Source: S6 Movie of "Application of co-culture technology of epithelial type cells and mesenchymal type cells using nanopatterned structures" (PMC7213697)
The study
The authors grow epithelial-type and mesenchymal-type cells on flat dishes or on dishes with a nanopore surface (pores 200 nm wide, 500 nm deep, 500 nm between centres), and test how the surface affects each cell type alone and in co-culture.

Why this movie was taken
It is the nanopattern half of a pair; S5 Movie is the flat-dish co-culture. Undifferentiated human pluripotent stem cells (hPSCs, H9 embryonic stem cell line), which grow as colonies, are cultured with proliferative mouse fibroblasts, apparently seeded at 1 × 10^5 and not treated with the growth inhibitor mitomycin C. The dish is gelatin-coated. Live imaging was on a Lumascope 720; the view looks like unstained transmitted light, with no fluorescent marker described. There is a single panel, with no labels, clock or scale bar in the frames seen. The text describes co-culture for 3 days, but the frame interval and exact time span are not given.

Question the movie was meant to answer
How do the hPSC colonies and the surrounding fibroblasts behave over time when grown together on the nanopatterned surface?

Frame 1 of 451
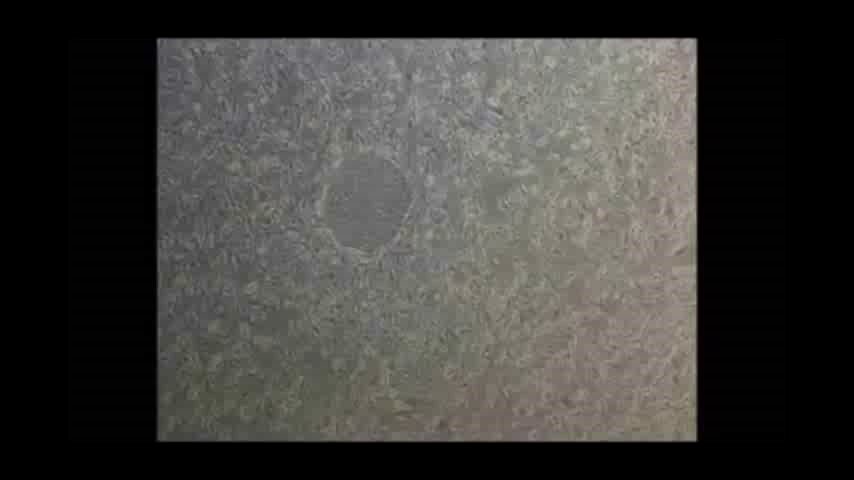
Two cell types with opposite social habits share this dish. Undifferentiated hPSCs are epithelial-like: E-cadherin junctions and a contractile actin belt around the edge normally hold them in tight, smooth-bordered colonies that grow by division from within. Fibroblasts are mesenchymal: they adhere mainly to the substrate through integrin focal adhesions, crawl singly and supply matrix and growth factors. Because these fibroblasts were apparently not treated with mitomycin C, they can keep dividing and compete for space. The 200 nm pores remove part of the flat area on which adhesions can form, so the experiment asks whether that restrains the fibroblasts, the colony, or both.

At the start, one compact, nearly round domain, most likely an hPSC colony, sits in a crowded fibroblast population. Its even interior and sharp, bright-rimmed border suggest cohesive cells under edge tension, with little mixing at the boundary. Individual cells inside cannot be resolved, partly because of compression, so a cell-free gap is not strictly excluded; later growth or closure should help decide. The fibroblasts outside form a coarse mosaic of short, refractile bodies, already near confluence and pressed up to the rim. Whether they are dividing, or the pores are limiting their spread, cannot be judged from one frame.

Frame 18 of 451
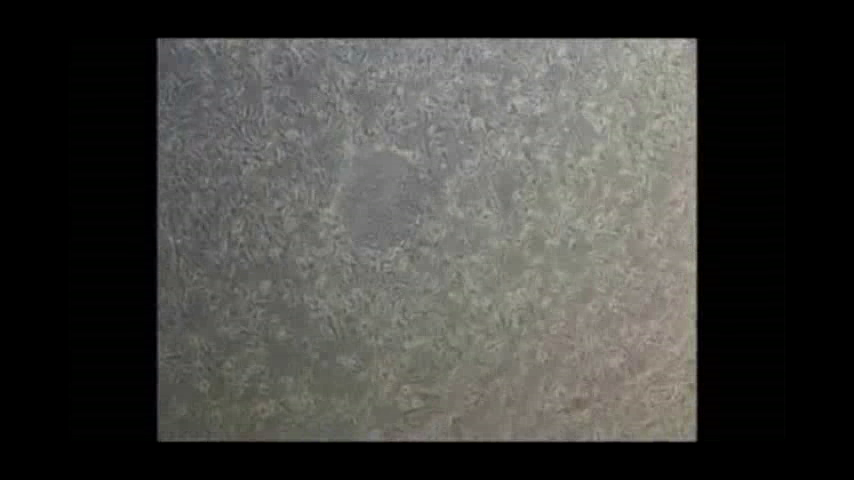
The fibroblasts keep rearranging locally while the smooth domain stays intact, so the boundary between the two populations holds over this interval. Refractile fibroblast bodies change shape and neighbours from moment to moment, and small smooth patches open and close among them. This fits mesenchymal cells making and releasing short-lived adhesions in a crowded layer, and it gives no clear sign that the pores have stopped them moving.

The domain keeps its width and height within edge blur, so it neither grows nor closes; over so short a time this does not separate a cohesive colony from a cell-free gap. Its bright, crisp rim becomes fainter and more irregular, mostly in the second half. Fibroblasts pressing on a colony edge, or a flatter, less tense edge, could do this, but the whole field also brightens and loses contrast then, which would soften the rim. The domain's sideways displacement is shared by the entire field in a single frame step, so it is a shift of the view, not colony migration. No divisions can be identified.

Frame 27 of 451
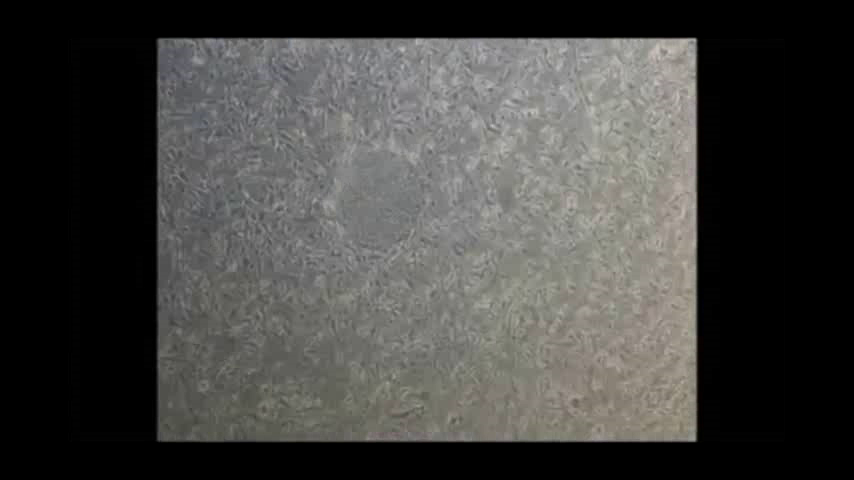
The boundary between the two populations is holding, and the smooth domain keeps its size: it is as wide as before within edge blur, and rounder. A gap being filled should lose area, so this modestly favours a cohesive hPSC colony, although its cells still cannot be resolved, no colony growth is measurable and the interval is short.

Along the domain's lower margin, some fibroblasts now lie as slender bodies parallel to the rim, with none clearly crossing it. Fibroblasts that meet a cohesive epithelial edge often turn and align along it, through contact inhibition of locomotion and steric guidance; that is probably happening here, though cells can also line the edge of a gap. Elsewhere the fibroblasts keep changing shape and neighbours, so they remain motile on the pores. The sharper cell texture late in the interval arrives with an abrupt brightening, so it is not evidence of spreading or proliferation.

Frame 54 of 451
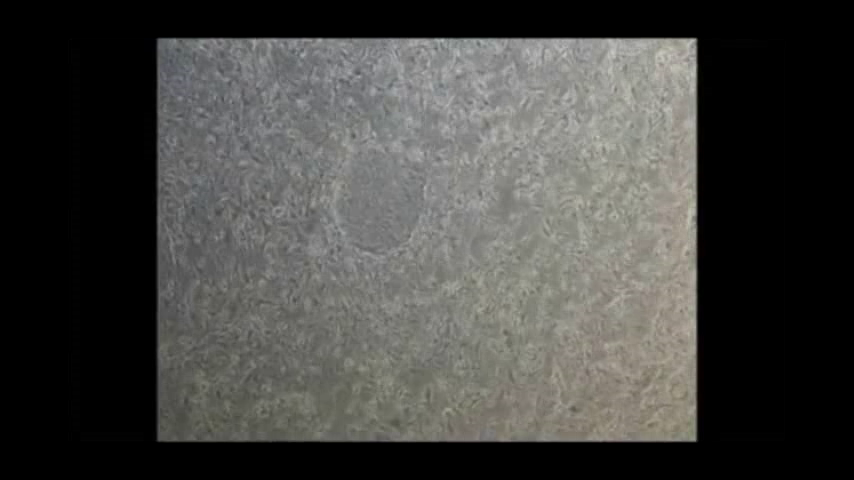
The smooth domain keeps its territory, behaving like a cohesive colony more than a gap being filled. It keeps about the same width, becomes slightly longer and more oval, and its lower rim sharpens into a thin, continuous arc. Edge cells pulling together through a junction-linked actin belt could produce that contour, but the rim's clarity fluctuates, so I would not infer rising tension. A fine grain is now easier to see inside, as expected of small, tightly packed hPSCs, though brightness and compression also affect it. The slight lengthening is too small to call growth.

The fibroblasts keep exchanging positions without visibly invading the domain. The slender bodies I noted along its lower margin do not persist, so any alignment there was transient. To the domain's right, one small smooth patch lasts throughout while another opens and shrinks, so the fibroblast layer probably still has local gaps or very flat cells. No divisions can be identified.

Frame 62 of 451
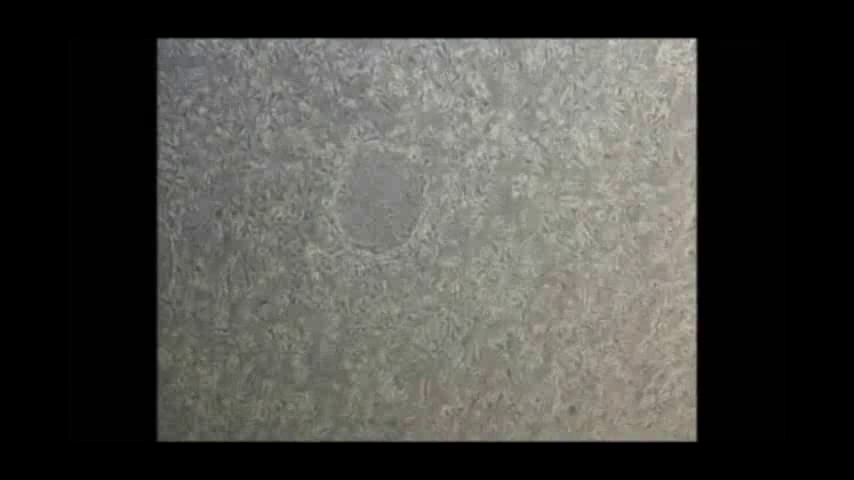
The hPSC domain and the fibroblasts remain in a standoff: the domain keeps its oval outline and nearly the same area, with no fibroblast visibly crossing in. A stable edge beside moving neighbours fits a cohesive colony holding its ground, but the interval is short, so it adds little against the gap explanation. The fine interior grain I took as modest support for packed hPSCs has largely faded with image quality, so it should carry little weight.

Outside, the fibroblasts remodel locally without net advance. To the domain's right, one spindle-like body broadens, then becomes slender again, as expected when a mesenchymal cell extends and retracts protrusions while renewing its adhesions. Just above it, two rounded, ring-like cells stay side by side throughout. They could be recent daughters that have not yet spread, but no division is seen, and two weakly attached neighbours would look the same. Proliferation on the pores therefore remains unproven.

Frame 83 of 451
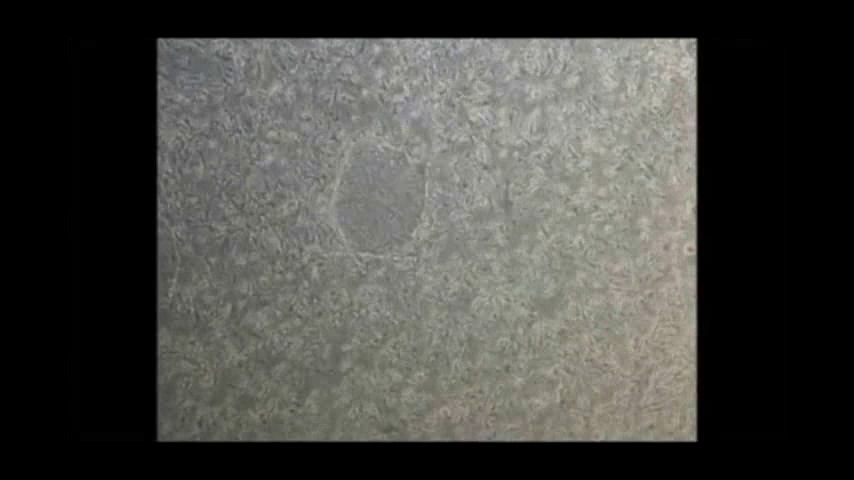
The smooth domain still holds its ground against the fibroblasts: its width is unchanged within edge blur, and it is at most a few percent taller as its left rim becomes a thin, nearly continuous bright line. A gap being filled should by now have lost area, so persistence continues to favour a cohesive hPSC colony, but growth is not yet measurable. Edge cells drawn taut between anchored points could give the continuous rim; sharper imaging also helps to show it. The fine interior grain returns, again compatible with packed hPSCs.

Bright, slender material runs along the lower and right margins, probably fibroblasts aligned along the colony edge or the edge's own thickened rim, although compression may exaggerate its straightness. No fibroblast visibly enters.

Farther right, the paired ring-like cells lose their identity as elongated bodies take over that spot, and the neighbouring smooth patch narrows to a slit. Local fibroblast spreading or rearrangement probably closes it; this does not show that the pair were daughters.

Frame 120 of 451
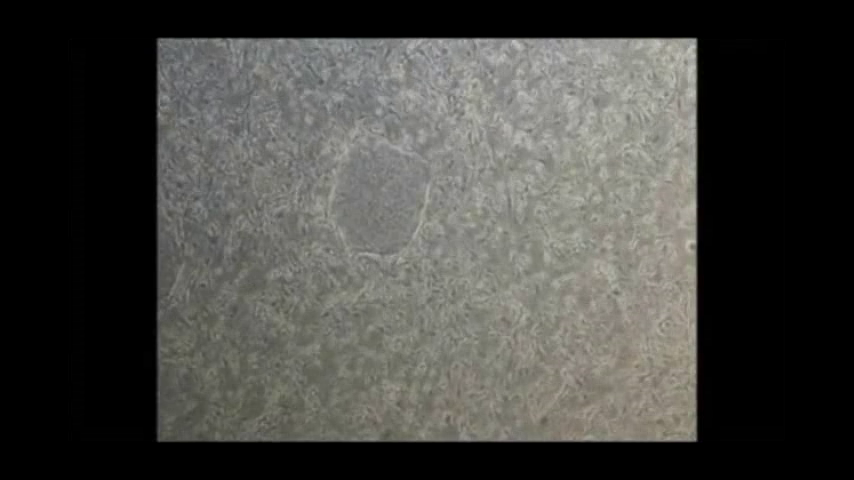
The hPSC domain begins to gain ground on the fibroblasts, but unevenly: its upper-right shoulder pushes outward while the lower margin barely moves. The domain ends roughly 5% wider with about a tenth more area, and its oval becomes a blunt polygon, with the corner appearing around mid-interval and persisting. A first measurable gain favours a growing colony over a closing gap, although fibroblasts retracting from a gap could also widen it. Division or spreading of edge cells probably drives the bulge where neighbours resist least; the straighter sides fit an actin belt under tension between adhesive corners. Neither is directly visible.

The right rim lengthens into a continuous bright line that follows the bulge, so it is more likely the colony's own edge than the aligned fibroblasts I suggested. The straight strip extending beyond the lower margin quickly disappears.

Farther right, a slender, dark body or cell border stays in place, bending at its lower end and then straightening, while neighbouring fibroblasts rearrange. Some fibroblast contacts may therefore outlast the general shuffling.

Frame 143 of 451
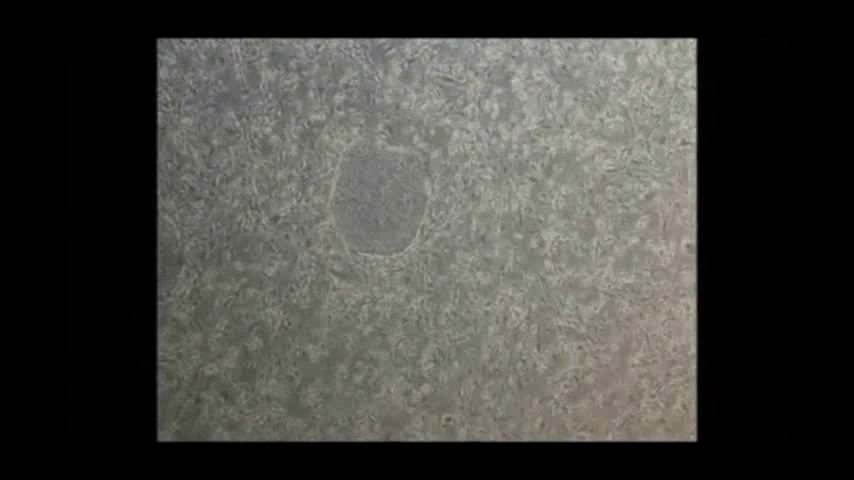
The hPSC domain stops gaining ground and reshapes its border instead. Its width is unchanged, the upper margin flattens and sits slightly lower late in the interval, and the angular lower end rounds into a smooth, continuous arc. A cohesive edge under actin tension would smooth its corners this way, while fibroblasts crowding the upper side could press it flat. The upper edge is faint, so the small loss there is uncertain, but it weakens my reading of steady growth: the colony may expand in bouts, or the earlier gains were partly shape changes.

From mid-interval, slender fibroblasts gather outside the lower-right margin and run roughly parallel to it, with none clearly entering. Guidance along the colony edge is again likely, though this alignment may also prove transient.

Farther right, the dark body I took as a possible lasting contact is lost early as its neighbours rearrange, so I would not call that contact durable. No division is identifiable.

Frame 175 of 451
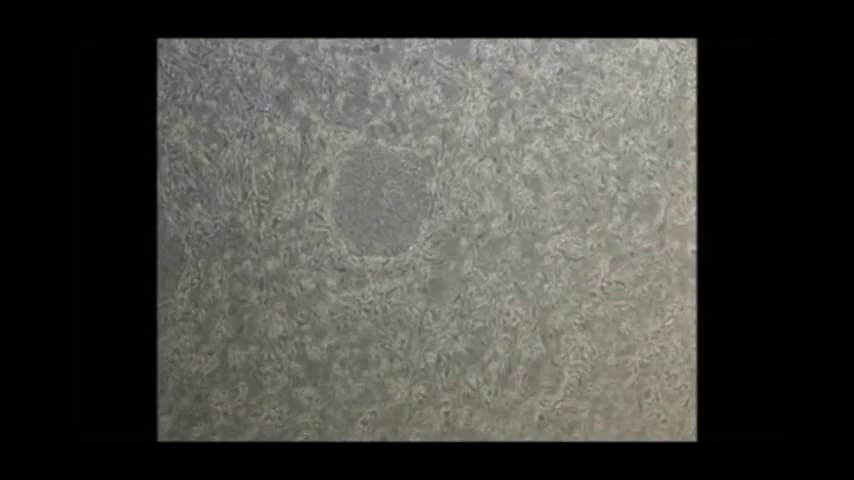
The hPSC domain resumes expanding while the fibroblasts pack closely around it. It ends roughly a tenth wider, with both sides advancing, slightly taller, and blunter at its lower end. Division inside the colony with edge cells spreading probably drives this, though neither is resolved. As the sides advance, the thin, smooth rim breaks into a coarser band of short, bright bodies, mainly in the second half. Edge cells that flatten as they spread would lose their bright profile, and fibroblasts pressed against them would supply the short bodies. Fine grain fills the interior as the rim fades, as expected of packed hPSCs, though a focus shift could contribute to both.

The curved fibroblast band along the lower margin lasts through most of the interval, so guidance along the edge now looks more durable than I suggested, even as individual bodies change. None clearly enters the domain.

Well to the upper right, one fibroblast appears as a bright ring and stays rounded late in the interval. It could be preparing to divide or be weakly attached; no daughters appear, so proliferation remains unproven.

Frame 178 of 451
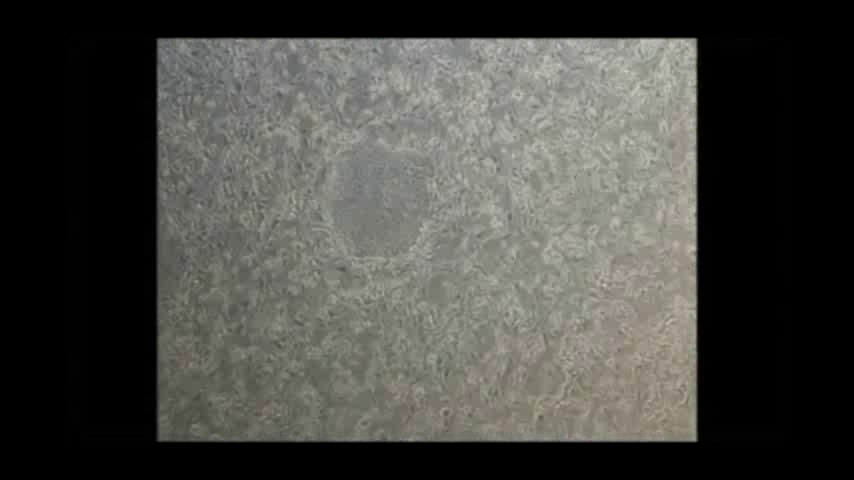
The hPSC domain holds its size and blunt-bottomed outline over this short interval, and the fibroblasts still line its lower and lower-right margins without visibly entering. The persistence of this curved band modestly supports guidance along the colony edge, but three frame steps are too few to show growth or retreat. The interior grain fades abruptly as compression coarsens the image, so the grain in my last note is weak evidence for packed hPSCs and its loss does not mean they flattened.

The rounded fibroblast well to the upper right stays a single bright ring, neither spreading nor producing daughters. Mitotic rounding and weak attachment both remain possible, and proliferation is still unproven. To the domain's right, some fibroblasts look more elongated and parallel, and a cluster below them gains clearer curved outlines; local protrusion and realignment could explain this, but the degraded texture makes it uncertain.

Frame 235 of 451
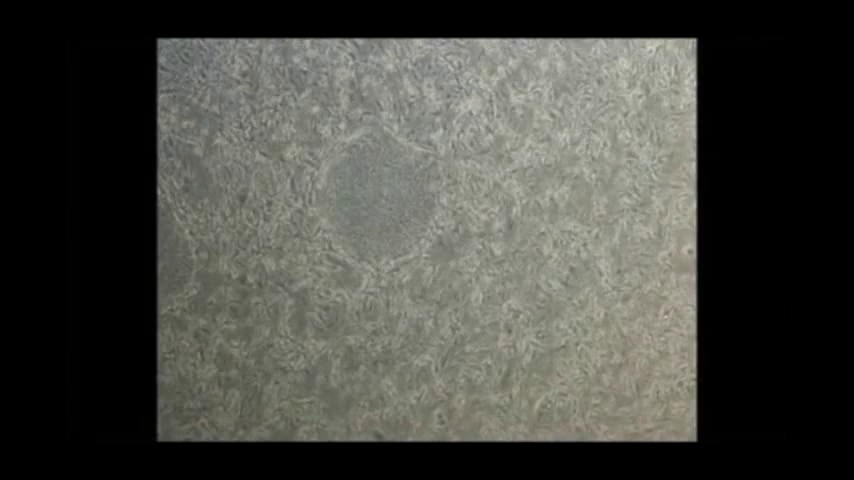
The hPSC domain keeps growing, clearly beyond edge flicker: it ends roughly a tenth wider and taller, and the gain accumulates through the whole interval rather than in one burst. The right side and top advance most, the lower and left margins also move out a little, and the flat upper margin becomes a peaked dome. This sustained expansion weakens the closing-gap explanation further. Division inside the colony probably supplies the pressure, with edge cells spreading where fibroblasts yield; neither is directly visible. Fine grain across most of the interior again fits packed hPSCs.

A bright strip along the upper-right shoulder appears early and persists, probably fibroblasts compressed and aligned along the edge, or the edge itself. None visibly enters the domain.

At the far left, a second smooth area with a convex, bright rim becomes plain in the first third and reaches farther into the fibroblasts by the end. It is probably another colony growing into view, since the main domain's edges move outward in the same way and the field itself does not drift enough to explain it. The rounded fibroblast at upper right can no longer be identified, so its fate is unknown.

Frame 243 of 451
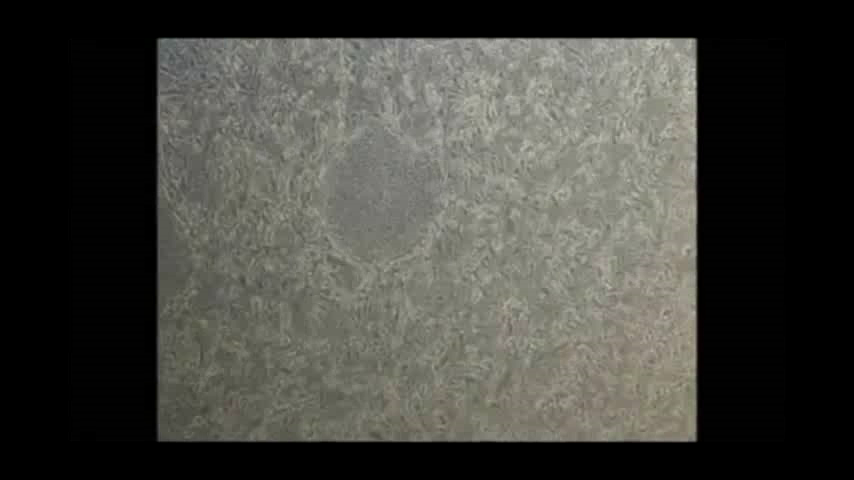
The hPSC domain keeps the ground it gained, with no further growth beyond edge blur. The interval is too short to show a true pause: at the recent pace only a few percent of area would be added. Its peaked top and blunt lower end persist. The interior grain fades at the very end as the image turns blocky after a brief change in brightness, so this says nothing about cell packing.

The border changes mainly in its contacts. The bright strip along the upper-right shoulder fades and shortens, while bright, slender bodies along the lower-left and lower-right margins form a clearer, V-like band. Fibroblasts are probably rearranging along the colony edge, and none visibly enters. The second smooth area at the far left keeps its oblique border, supporting another colony.

Near the right margin, one ring-like cell stays rounded without visible daughters, so proliferation remains unproven. Smooth patches appear among the fibroblasts nearby, but their blocky edges point to compression; some patches I earlier read as local gaps may have had the same cause.

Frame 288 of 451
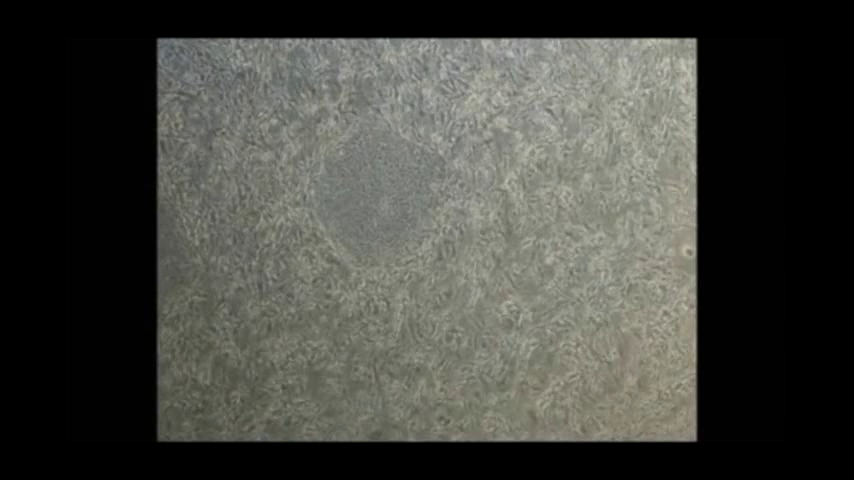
The hPSC domain keeps moving outward, ending roughly a tenth wider. Both sides advance gradually, while its height barely changes, and a blunt corner persists at the right shoulder. Continued expansion fits a cohesive colony, with division inside and edge-cell spreading as probable drivers. Grain now fills the interior almost throughout, making packed hPSCs more credible, although sharper imaging helps.

The V-like fibroblast band beneath the colony stays clear at first, then breaks into short bodies, so fibroblasts probably exchange places along this edge without visibly entering. Outside, slender bodies form more parallel patches, as crowded fibroblasts often do, though clarity may exaggerate this. The far-left area loses its bright rim but keeps its smooth, faintly grained interior and convex border, just as the main colony kept its territory when its own rim broke up, so a second colony remains the best reading.

Near the right margin, the ring-like cell remains single and rounded. If the movie spans three days, that is several hours, favouring weak attachment or damage over normal mitosis.

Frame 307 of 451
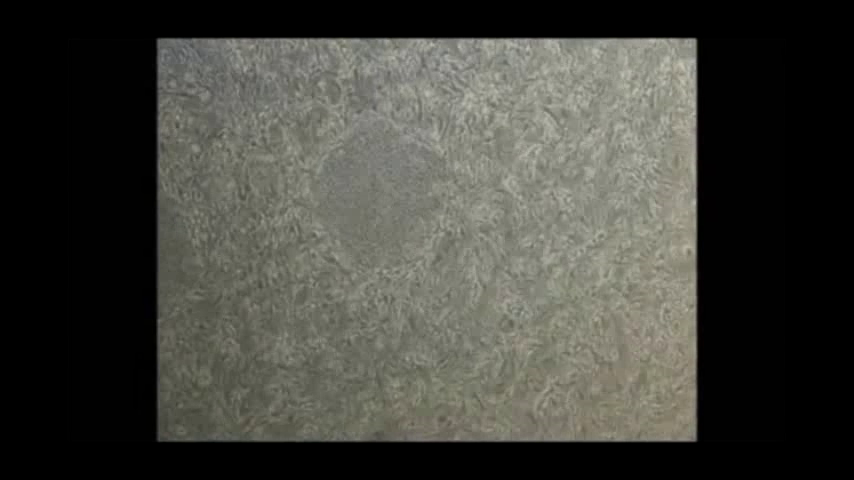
The hPSC domain holds the ground it gained, with width and height unchanged beyond edge blur, so the last expansion is again followed by a hold. A brief haze over the whole field partway through hides its border, but the same blunt right shoulder and tapered lower end return afterwards, so the colony did not dissolve and re-form. The interior grain, patchier after the haze, is not evidence of a change in cell packing.

The lower rim then shows a beaded arc of short, bright bodies, probably fibroblasts rounded or shortened against the colony edge, and none visibly enters.

Well to the right, a short chain of small, round, ring-like bodies appears among the fibroblasts with the haze and persists. They could be poorly attached or dying cells, or fibroblasts rounding up in place; their abrupt arrival as a row fits settled material better than synchronous mitosis. The older ring-like cell at the right margin remains single, though fainter, so it still gives no evidence of division.

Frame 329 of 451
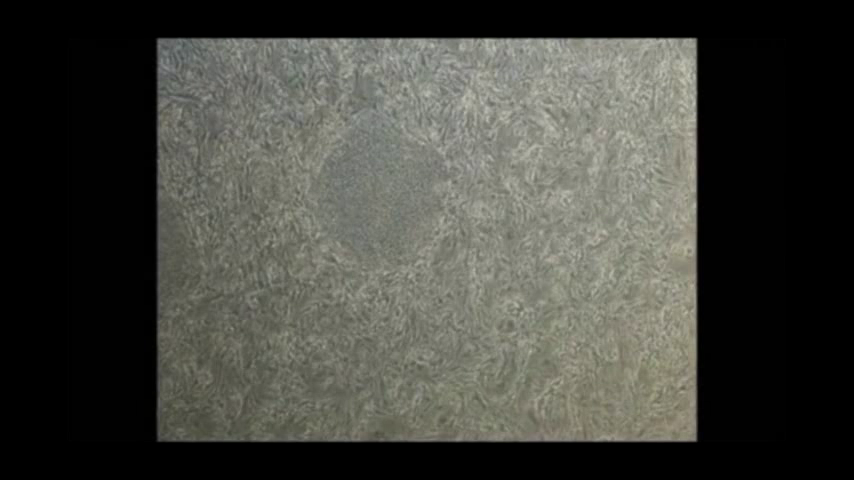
The hPSC colony gains at most a few percent over this interval, close to edge blur. Its upper sides look straighter and meet in a clearer peak, as a cohesive edge would if actin tension pulled between a few anchored points, though the sharper image also helps define them. Dense, even grain fills the interior throughout, again compatible with packed hPSCs.

The fibroblasts are slowing down. Over ten frames their pattern of bodies now stays about 80% similar to itself, against roughly 35% early in the movie, and it does so alike near and far from the colony. They appear as finer, slender bodies in parallel patches and swirls, including rows running up to the colony's upper-right side. The finer spacing fits denser packing, which would hold each crawling cell in place; sharper images contribute, and a shorter time between frames is not excluded. The small smooth patch right of the colony persists, then narrows late as texture encroaches. The lower rim loses its beaded look, with no visible entry.

The chain of ring-like bodies breaks up early and disappears, so it was short-lived, favouring loose material or transient rounding over lasting dead cells.

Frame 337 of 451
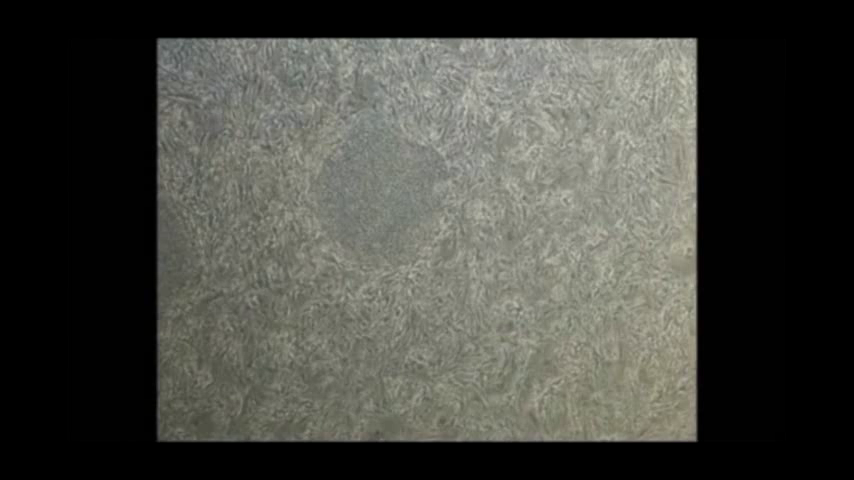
The hPSC colony holds its outline, with width and height unchanged beyond edge blur over these few frame steps. Its lower-right side looks straighter and more oblique only at the very end, as fibroblast-like texture seems to encroach there. Fibroblasts pressing on a yielding edge could do this, but so abrupt a change may be a compression effect, so I would not call it invasion or retreat.

The fibroblasts keep their swirls and parallel rows while individual bodies shift only slightly, so local alignment outlasts this interval and the layer is probably crowded enough to limit net movement. To the colony's right, one small ring-like body becomes clearer early and remains single, giving no evidence of division.

At the far left, the smooth area still shows its convex border, clearer from mid-interval, in line with a second colony.

